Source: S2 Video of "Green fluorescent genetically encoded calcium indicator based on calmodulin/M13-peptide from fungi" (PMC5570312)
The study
The authors build a green calcium sensor, FGCaMP, from fungal calcium-binding parts and test it as purified protein, in cultured cells and in living zebrafish larvae.

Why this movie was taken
It tests the sensor in vivo on a light-sheet microscope. The zebrafish larva (4 days post fertilization, nacre, pan-neuronal Gal4 line) expresses FGCaMP transiently in a subset of neurons; the text places the recording in the midbrain. It is paralysed, embedded in agarose and given 4-aminopyridine (1 mM) to stimulate neurons. Green emission is recorded with 405 and 488 nm light sheets. FGCaMP is read as a ratio: higher calcium means more signal with 488 nm and less with 405 nm excitation. Blue presumably shows the 405 nm channel and green the 488 nm channel, as in the paper's figure; the movie carries no colour key for this. Single 3D view in a gridded box; scale bar 15 µm; printed clock 0 to about 14 min (stated rate 0.7 Hz).

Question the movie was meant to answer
Does the signal in the two channels change over time in individual neurons during 4-aminopyridine treatment, and if so, where and how?

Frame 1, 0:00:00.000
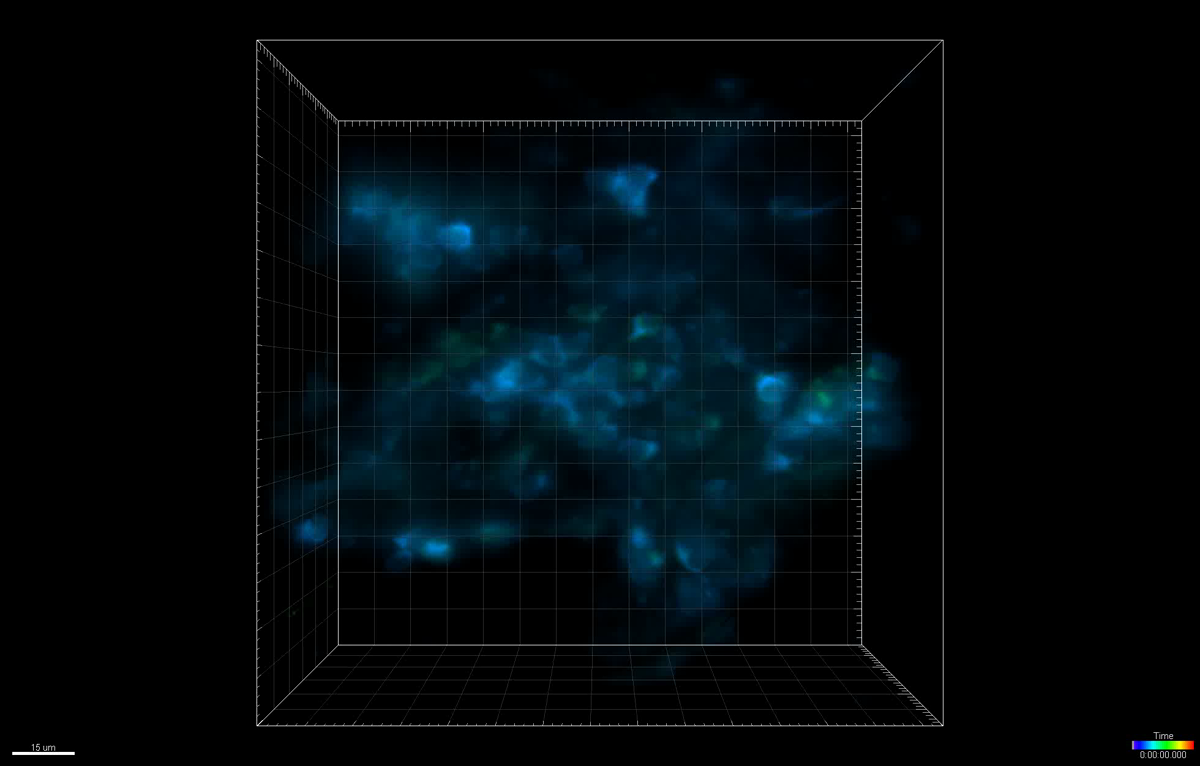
Scattered midbrain neurons in this larva carry FGCaMP, because transient expression reaches only some cells of the pan-neuronal line; the dark gaps probably hold unlabelled neurons and neuropil. When a neuron fires, voltage-gated channels (and, at synapses, glutamate receptors) admit calcium, which pumps and exchangers then clear. Calcium makes the sensor's fungal calmodulin clasp its M13-like peptide, most likely shifting the attached GFP chromophore from the protonated form excited at 405 nm to the deprotonated form excited at 488 nm. A real calcium rise should therefore move the two signals in opposite directions within one cell, whereas movement or differing expression should change both together.

4-Aminopyridine blocks voltage-gated potassium channels, which slows repolarization, prolongs spikes and boosts transmitter release, so it should push neurons and their circuits toward repeated firing.

At clock zero most labelled neurons look calcium-poor: the presumed 405 nm signal dominates the rounded somata and the central cell cluster. A few cells in and beside that cluster, and a faint elongated band alongside it, show relatively more 488 nm signal, perhaps from higher calcium. One frame cannot establish that, since display scaling sets the apparent balance, nor does it show how long the drug has been acting.

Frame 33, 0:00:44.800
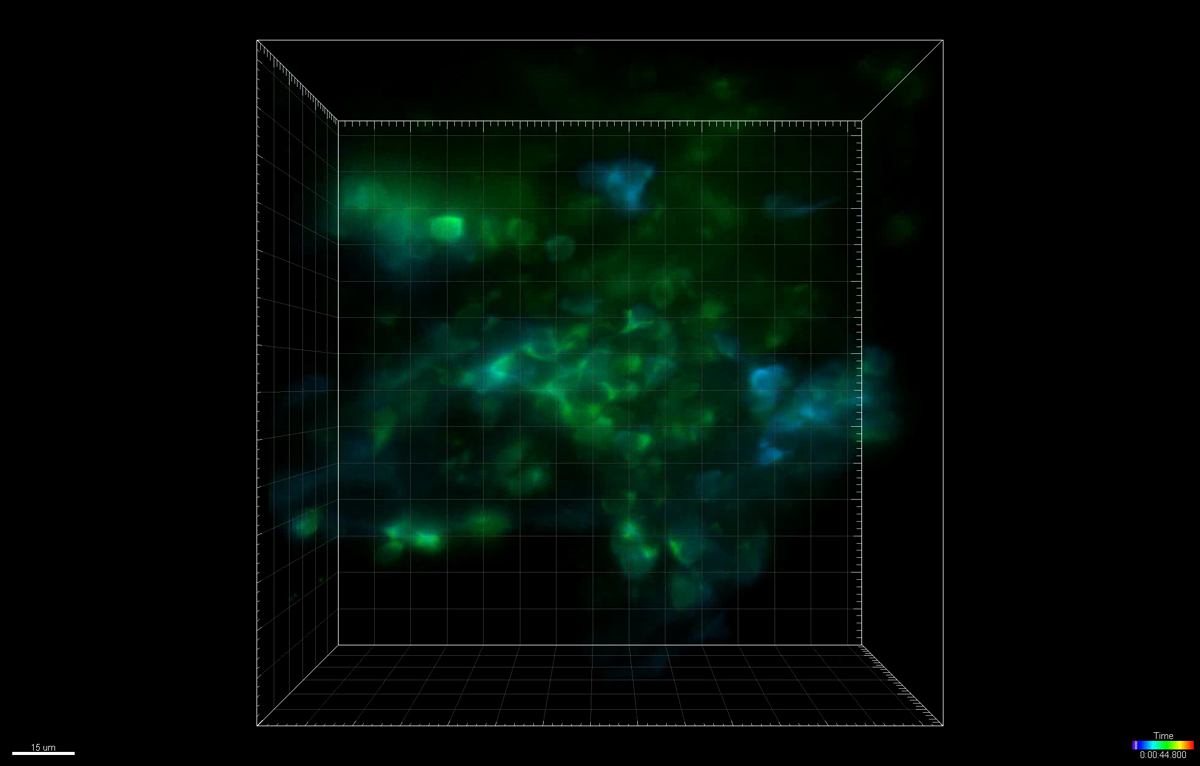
A wave of calcium entry recruits this midbrain network within 45 seconds, as expected if 4-aminopyridine drives runaway firing. One neuron at the central cluster's upper margin leads: between 11.2 and 12.6 s its soma and thin process flip from 405 nm- to 488 nm-dominated while most neighbours stay low. A few of the opposite-flank group's outer cells gain modestly at about the same time, and one cell below the cluster 1.4 s later. Cells around the leader follow, and by about 30 s much of the central cluster is high, along with groups beyond it.

The centre then subsides. The leading neuron regains 405 nm signal, so pumps and exchangers are probably clearing its calcium, while the outlying group far from the cluster, still low at the central peak, switches over late. The opposite-flank group rises only partly and falls back, and one compact labelled patch barely responds.

These opposing, reversible shifts argue against movement or bleaching. Spread over tens of seconds is far slower than synaptic transmission, so recruitment probably builds through repeated excitation, perhaps helped by accumulating extracellular potassium. The movie cannot show whether the first neuron triggers the others.

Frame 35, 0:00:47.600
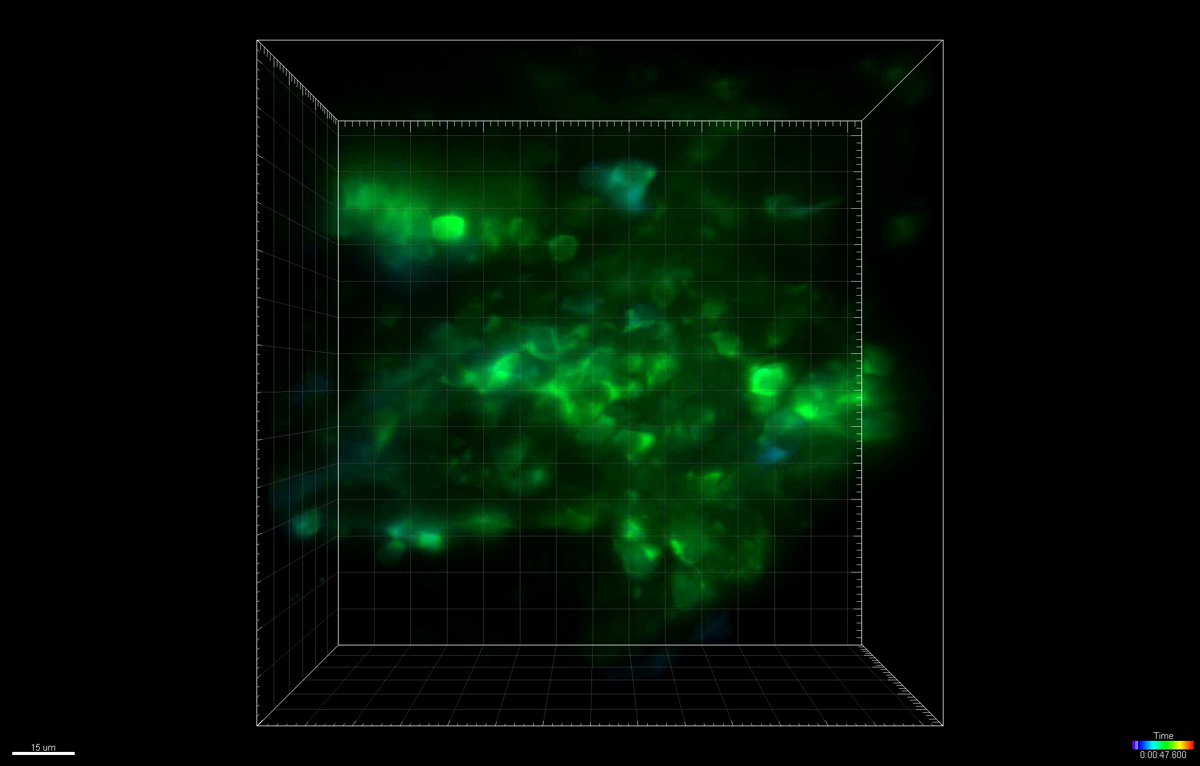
A second, much faster calcium surge sweeps the midbrain network within 2.8 s. The opposite-flank group, which had only partly risen before, now flips from 405 nm- to 488 nm-dominated. Its outer cells lead at 46.2 s, and the large round soma nearest the centre follows. The central cluster, which had been subsiding, rises again by 47.6 s with the cells below it, while the outlying group keeps climbing. The surge therefore does not simply spread outward from the centre.

Such near-synchrony suggests a network burst through synapses already strengthened by 4-aminopyridine, the first wave perhaps having left cells depolarized. At 1.4 s per volume, the synaptic order is hidden.

A brightness change common to all cells is unlikely, because one small cell beside the flank group stays largely 405 nm-dominated. A peripheral pair, already raised by the first wave, changes little: its larger cell dips at 46.2 s and is back up by 47.6 s. The compact patch, almost unresponsive before, now shifts partway toward 488 nm, so it was late or weakly recruited.

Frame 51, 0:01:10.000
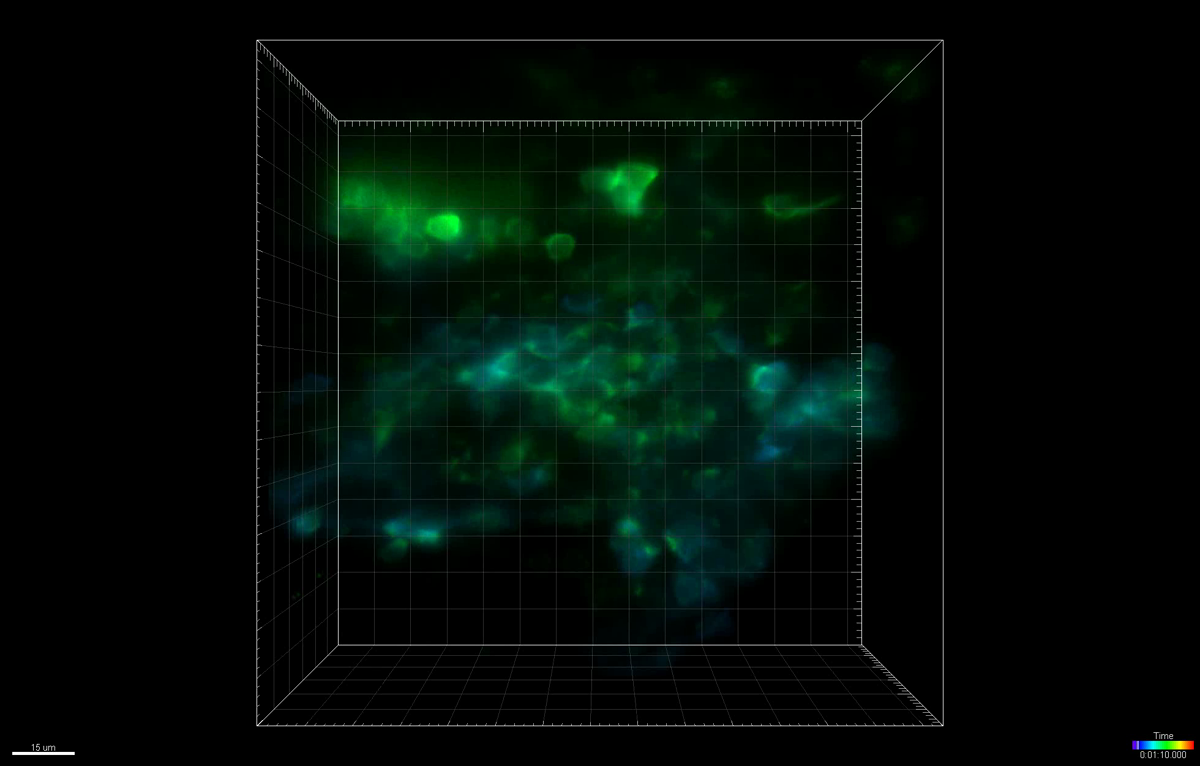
The network burst peaks at about 50 to 53 s, then most of the midbrain clears its calcium over roughly 15 to 20 s, several times slower than it rose. At the peak even weak responders join: the compact patch and an elongated neuron with a process flip to 488 nm, the peripheral pair rises strongly, and the small cell beside the flank group shifts too, so its earlier resistance was only a delay.

Recovery is staggered. The peripheral pair, the flank group's outer cells and the cells farthest below the cluster are halfway back by about 59 to 62 s. The flank group's large round soma follows at about 64 s, and the central cluster at about 66 s, still keeping some 488 nm signal at 70 s. Firing has probably stopped, perhaps through vesicle depletion, inhibition or calcium-activated potassium channels, leaving pumps, exchangers and sensor unbinding to set the decay.

The outlying group, compact patch and elongated neuron stay high, so this is not global bleaching. They may still be firing, or may clear calcium more slowly; the ratio cannot distinguish these.

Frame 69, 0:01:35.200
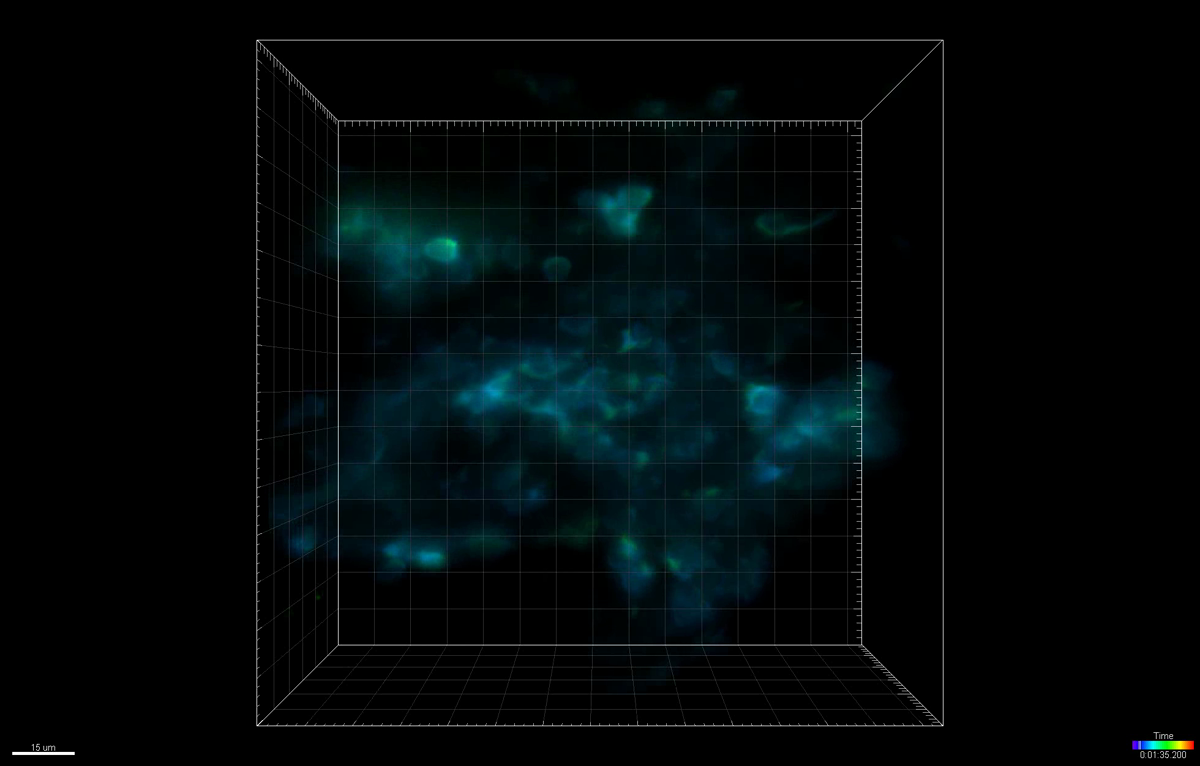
The midbrain network falls quiet and even its slowest neurons now clear calcium, with no new burst visible over these 25 s. The central cluster finishes first, becoming largely 405 nm-dominated by about 83 s. The outlying group and compact patch follow gradually, and the patch clearly regains 405 nm signal as its 488 nm signal falls, the opposing change expected as calcium leaves the sensor. The elongated neuron and the round cell near the outlying group do the same: their 405 nm signal returns while their 488 nm signal falls by about half. All were therefore slow, not locked high: firing perhaps outlasted the network burst, or heavier calcium loads and sensor buffering prolonged recovery.

Clearance is incomplete. The brightest outlying soma and a few small cells below the cluster keep relatively high 488 nm signal, perhaps from residual calcium or a different baseline ratio.

From about 80 s all the tissue also shifts together by roughly 4.5 µm, probably sample drift, which can change brightness but hardly explains the opposing channel changes.

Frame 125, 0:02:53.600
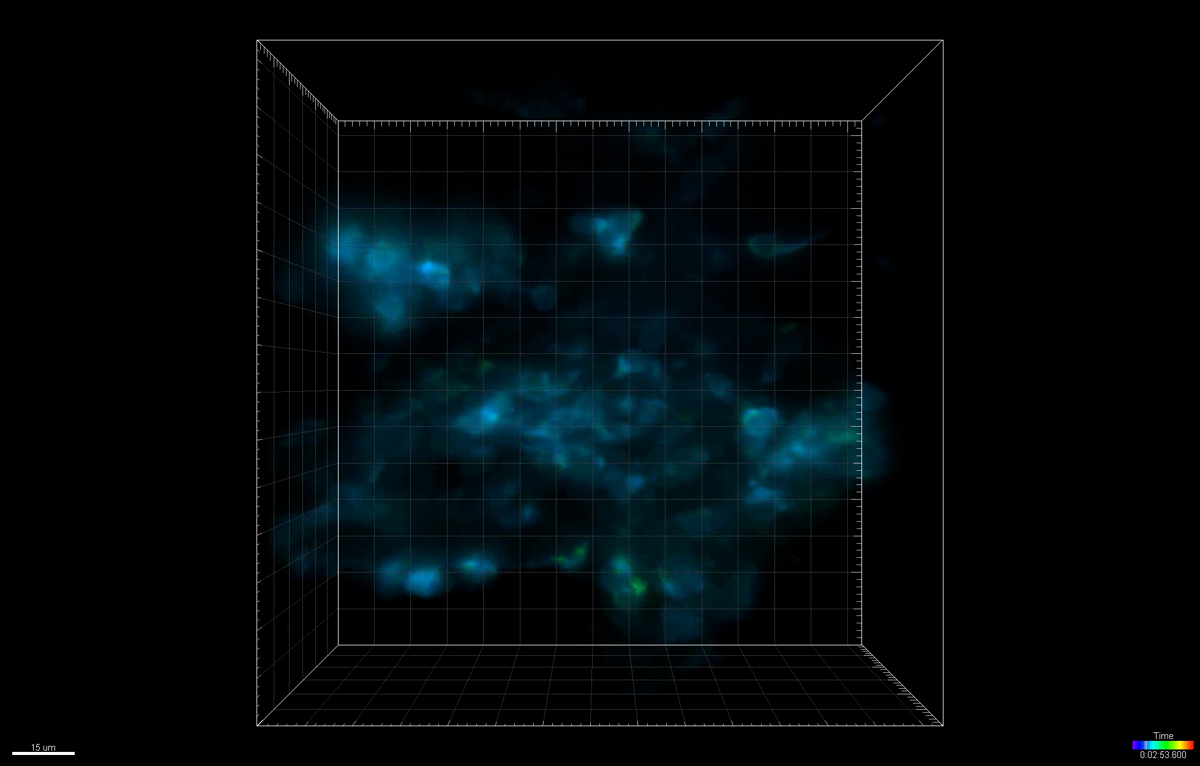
The midbrain network switches from global bursting to small local calcium events, while the slow cells finish recovering. By about 2:02 the outlying group, including its brightest soma, has lost 488 nm signal and regained strong 405 nm signal, so its lingering signal was residual calcium, not a high baseline ratio. The compact patch and the elongated neuron follow.

The central cluster then fires locally twice. Its lower side rises from about 2:08 to 2:11, joined at 2:14 by the upper margin and the side toward the flank group; all are low by 2:16. The lower side rises again at 2:22 to 2:24 and has recovered by 2:27. Cells below the cluster flicker several times, most strongly at about 2:41, 2:47 and 2:52, each rise lasting only a few seconds, and a slim neighbouring process stays 488 nm-high throughout. The outlying group joins none of these events.

4-Aminopyridine therefore probably still keeps local circuits excitable, but inhibition, depleted vesicles or inactivated sodium channels may stop activity from spreading. The separate timing fits independent local firing, though a weak link between the sites cannot be excluded.

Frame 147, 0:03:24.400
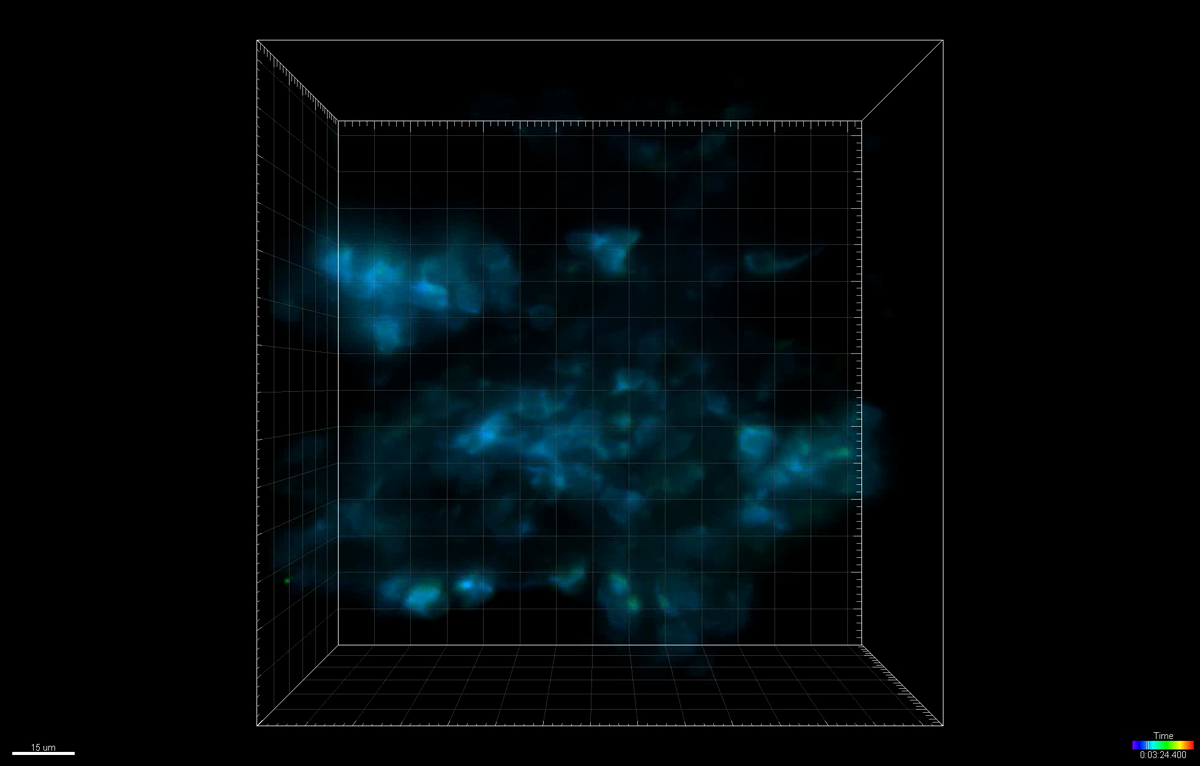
The midbrain stays in its low-activity state, with small calcium events arising and ending at separate sites. Around 3:03 one cell below the central cluster, beside those active earlier, gains 488 nm signal, then mostly loses it within about 6 s. Near 3:10 several sites rise together for one 1.4 s volume: two cells below the cluster, the flank group's outer edge and small spots on the cluster's flank-facing side. By 3:12 they have mostly fallen back. Near 3:15 a patch of the cluster toward the flank group is higher, and by 3:19 it is low too. The outlying group and compact patch stay 405 nm-dominated.

Recovery within seconds, much faster than after the network burst, suggests brief firing and small calcium loads. The joint rise at 3:10 suggests that shared input can still link distant cells for a moment, although chance overlap is possible. 4-Aminopyridine probably still favours such firing, but recruitment remains below what a network burst needs.

Between about 3:19 and 3:24 all the tissue shifts by roughly 3 µm, so the outlying group's brightening is probably not calcium-driven. The slight 488 nm gain in one cell of the peripheral pair and the slim process's partial return toward 405 nm are uncertain too.

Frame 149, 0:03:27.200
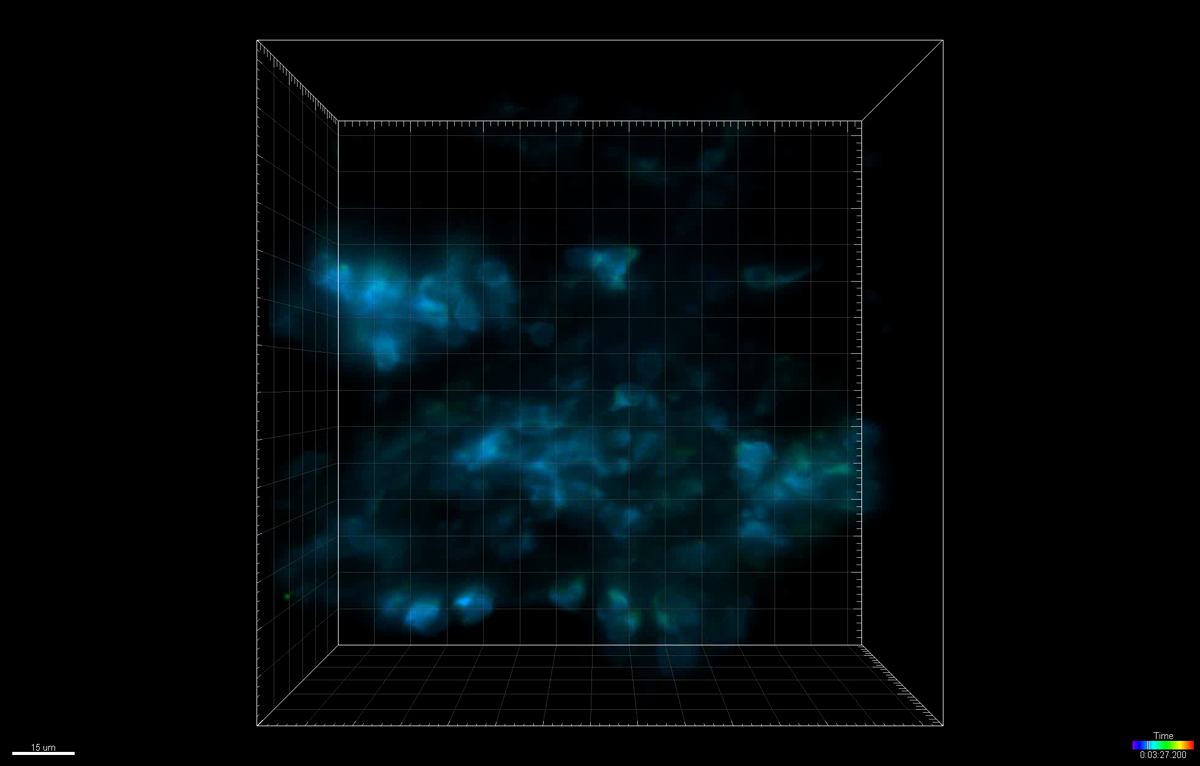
The midbrain network stays in its low-activity state, with no burst or clear new calcium event in these 2.8 s. The central cluster and outlying group remain 405 nm-dominated, while the flank group keeps its mixed signal.

The clearest cellular change is in the peripheral pair: the cell that had gained slight 488 nm signal returns to 405 nm dominance by 3:25.8 and stays there. A small calcium load being cleared after brief firing would explain this, though the change is modest and coincides with movement. A slight 488 nm gain along the compact patch's margins is even less certain, because its interior stays 405 nm-rich.

All labelled cells move together by another 4 µm or so, keeping their arrangement. That means the brain is shifting as a whole, probably through sample drift or residual body movement, rather than neurons migrating. Rounded somata in the outlying group now show clearer rims, perhaps because the shift changes how they are optically sectioned; this need not reflect calcium.

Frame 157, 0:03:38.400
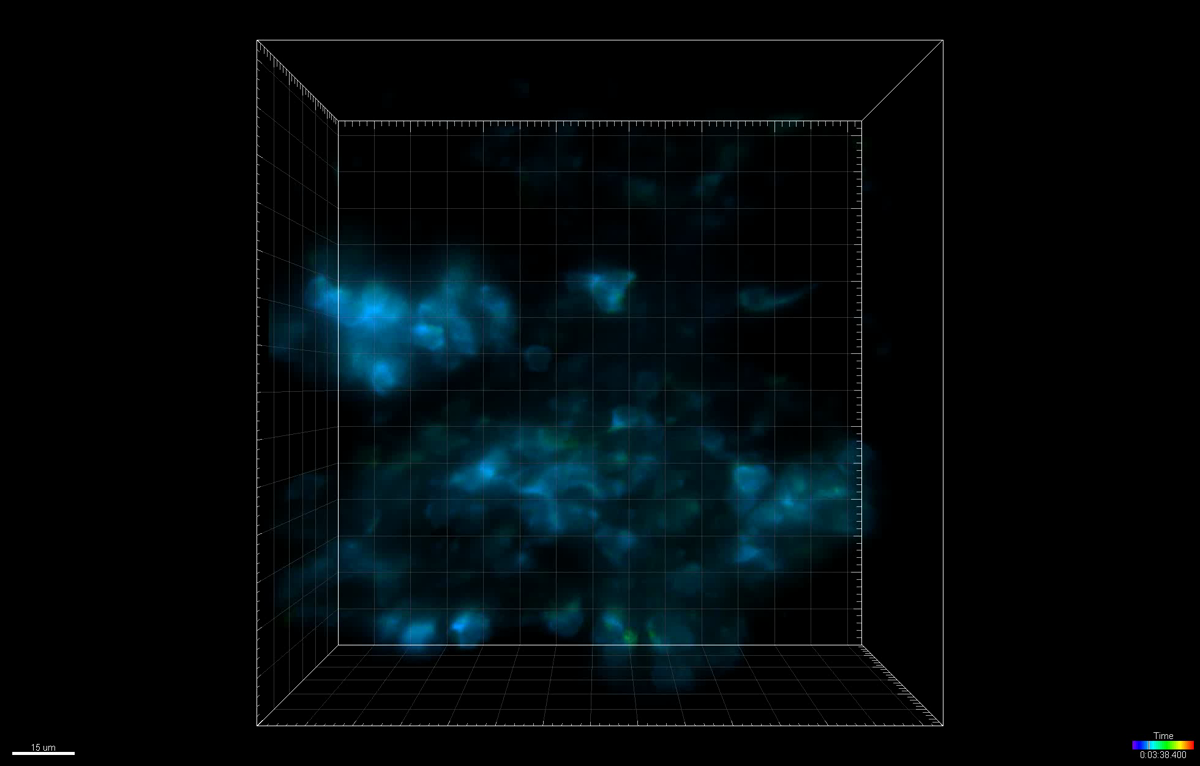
The midbrain stays below network-burst threshold, but small groups of neurons take turns admitting calcium. At 3:30.0 one cell below the central cluster gains strong 488 nm signal within a single volume, and it is already subsiding at 3:31.4, when the cluster's lower side begins to shift. By 3:32.8 the first cell's neighbour is higher and the cluster's lower side is clearly raised. The lower side has partly recovered by 3:34.2, a curved patch nearer the flank group is raised at 3:35.6, and small spots toward the flank group rise by 3:37.0. The cluster's upper margin shows a weak 488 nm gain at 3:38.4, too recent to judge.

Such brief rises suggest short spike bursts, with small calcium loads quickly cleared. The close succession of the lower cells and the cluster's lower side makes a synaptic link or shared input more plausible than before, though coincidence remains possible. The outlying group never joins, so 4-aminopyridine's excitation probably stays locally contained.

All the tissue drifts about 5 µm, which cannot explain such local, reversible changes.

